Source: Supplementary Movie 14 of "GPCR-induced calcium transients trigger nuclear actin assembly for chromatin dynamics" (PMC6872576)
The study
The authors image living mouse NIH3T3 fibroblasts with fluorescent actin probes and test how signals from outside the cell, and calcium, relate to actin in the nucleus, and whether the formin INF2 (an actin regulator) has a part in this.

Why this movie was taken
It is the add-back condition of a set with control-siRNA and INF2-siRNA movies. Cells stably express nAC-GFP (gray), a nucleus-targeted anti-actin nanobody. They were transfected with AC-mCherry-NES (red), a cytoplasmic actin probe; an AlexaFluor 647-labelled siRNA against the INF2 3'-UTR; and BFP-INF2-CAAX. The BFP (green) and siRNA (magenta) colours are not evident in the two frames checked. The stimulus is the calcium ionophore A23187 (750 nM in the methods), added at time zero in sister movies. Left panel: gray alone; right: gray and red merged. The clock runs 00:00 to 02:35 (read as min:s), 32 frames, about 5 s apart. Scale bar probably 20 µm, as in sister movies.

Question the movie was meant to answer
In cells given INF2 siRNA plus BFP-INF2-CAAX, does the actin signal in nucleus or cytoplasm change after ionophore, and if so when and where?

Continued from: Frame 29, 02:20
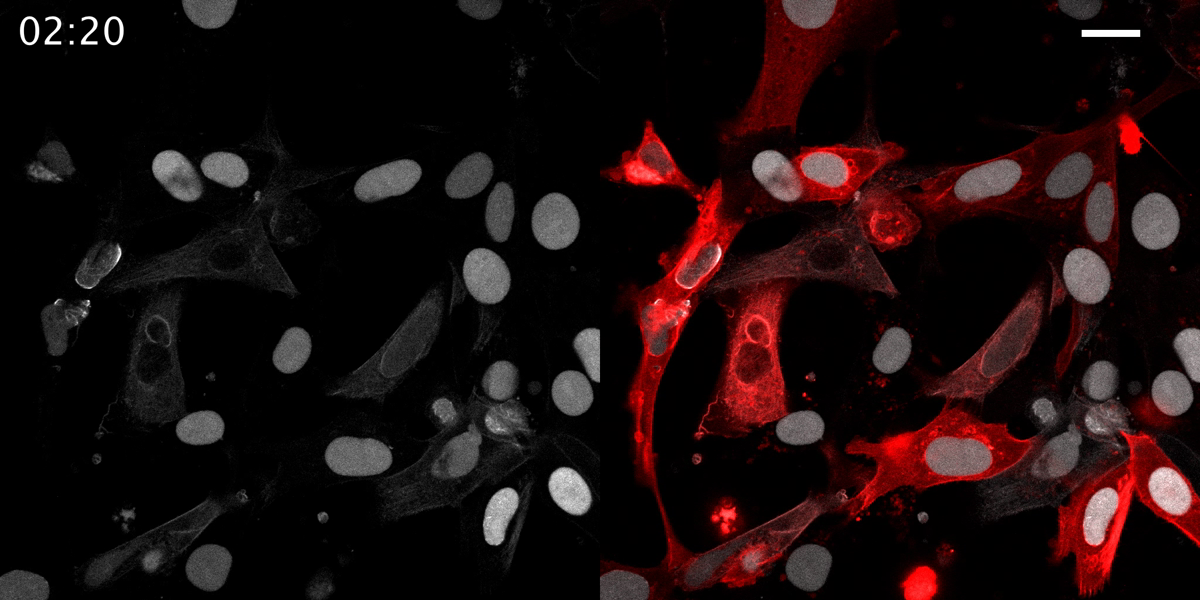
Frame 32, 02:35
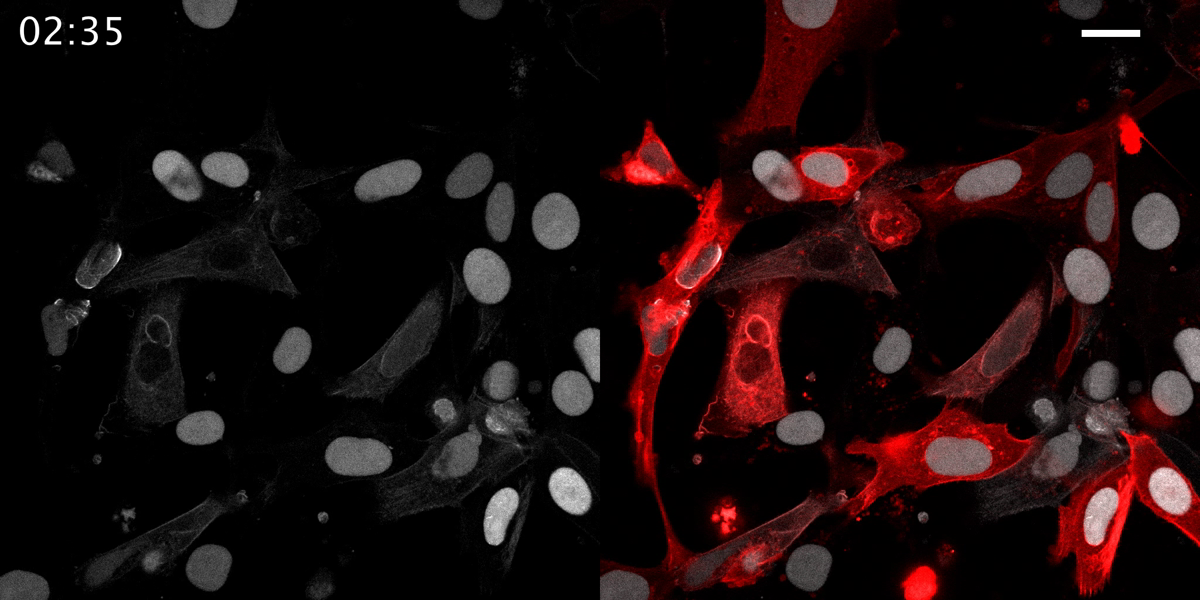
The cells end the recording with most nuclear filaments gone and some actin structures still in place. The strongest responder is nearly smooth apart from one short rod, the oval nucleus stays uniform, and the tail-side nucleus is smooth again with its diffuse signal back at the starting level. That full recovery shows a reversible redistribution of the nuclear probe, as expected if actin assembled and then depolymerised.

The lobed neighbour still has filament bundles, though they are slightly dimmer, and its body remains clearly below its starting level. The elongated cell's original streak stays brighter than at the start, while its opposite rim is a little fainter. The broad fibroblast keeps its AC-mCherry-NES mesh and the strongest ring yet around its smaller compartment.

Together, the movie shows nuclear assembly beginning at about 00:20 in some cells and a few seconds later in others, peaking near 00:45 to 01:10, and mostly reversing by 02:20. Cytoplasmic mesh appears from about 00:15 and lasts longer. That is compatible with INF2-CAAX restoring a calcium response, but attributing it to INF2 needs comparison with the knockdown and a readout of which cells carry BFP and siRNA.

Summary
Fibroblasts hold actin in a large cytoplasmic network and a smaller, mostly unassembled nuclear pool. The ionophore raises calcium without a receptor; in other cells INF2 then builds filaments at the ER, and in these fibroblasts also at the nuclear envelope. Through 00:10 neither pool clearly responds. From 00:15 the broad fibroblast forms an AC-mCherry-NES mesh, and by 00:20 the spindle-shaped cell has lost its bright cortical edge. Nuclear assembly begins at about 00:20 in the tail-side, oval and elongated nuclei and by 00:25 in the strongest responder and the lobed nucleus. Meshes, rods, bundles and rims form as the diffuse nAC-GFP pool dims, by about a third in the tail-side nucleus. The response peaks at about 00:45 to 01:10. Bright filaments are nearly gone from the oval nucleus by 01:40, from the strongest responder by about 02:00 apart from a few rods, and from the tail-side nucleus by 02:20, with the diffuse signal returning. The lobed nucleus keeps its bundles, the elongated nucleus keeps its rims, and the broad fibroblast's mesh persists while the ring around its smaller compartment strengthens to the end. Several nuclei stay smooth throughout.

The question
Yes for the change, only partly for its cause. In the nucleus, actin signal changes in roughly ten cells: assembly starts at about 00:20 to 00:25, inside the nucleus and along its edge, and mostly reverses by 02:20. In the cytoplasm, perinuclear mesh appears from about 00:15 as cortical signal falls in some cells, and it lasts through 02:35. A slow focal drift affects basal structures, but stable outlines of unresponsive nuclei and depletion of the diffuse pool make focus a poor explanation for the nuclear changes. Scored by nuclear texture, 8 of 20 separable nuclei pass here (at least five rise and then return; some others are affected by overlap or focus), 7 of 18 in the control-siRNA movie and none of 37 in the INF2-siRNA movie. This fits rescue by INF2-CAAX, but it is one field per condition. BFP and siRNA signals are not evident, one responding nucleus lacks detectable AC-mCherry-NES, and some responders may have kept endogenous INF2.

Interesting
1. The diffuse nuclear pool mirrors filament assembly. In the tail-side nucleus it falls by about a third and fully recovers by 02:35, whereas the lobed nucleus loses over 40% of its diffuse signal and regains little. I am confident of the difference but not its cause, which could be calcium decay or filament turnover. Simultaneous calcium imaging and photobleaching recovery of nuclear actin would test it.

2. The nAC-GFP ring around the broad fibroblast's smaller compartment strengthens from 00:20 and gains over 40% between 01:00 and 02:35, while nuclear filaments are lost. If it is a nuclear lobe or small nucleus, actin may accumulate there preferentially, but it could be a vacuole. Confidence is high for the change and low for its identity. A DNA dye, an envelope marker and z-stacks would distinguish these.

3. The longest-lived nuclear filaments lie in irregular nuclei: the elongated cell's, with a streak already present, and its lobed neighbour's, with bundles in one lobe. Envelope stress or cytoplasm trapped in folds might stabilise them. Confidence is high for persistence and low for the link. Phalloidin and lamin staining, scored against nuclear shape, would test it.

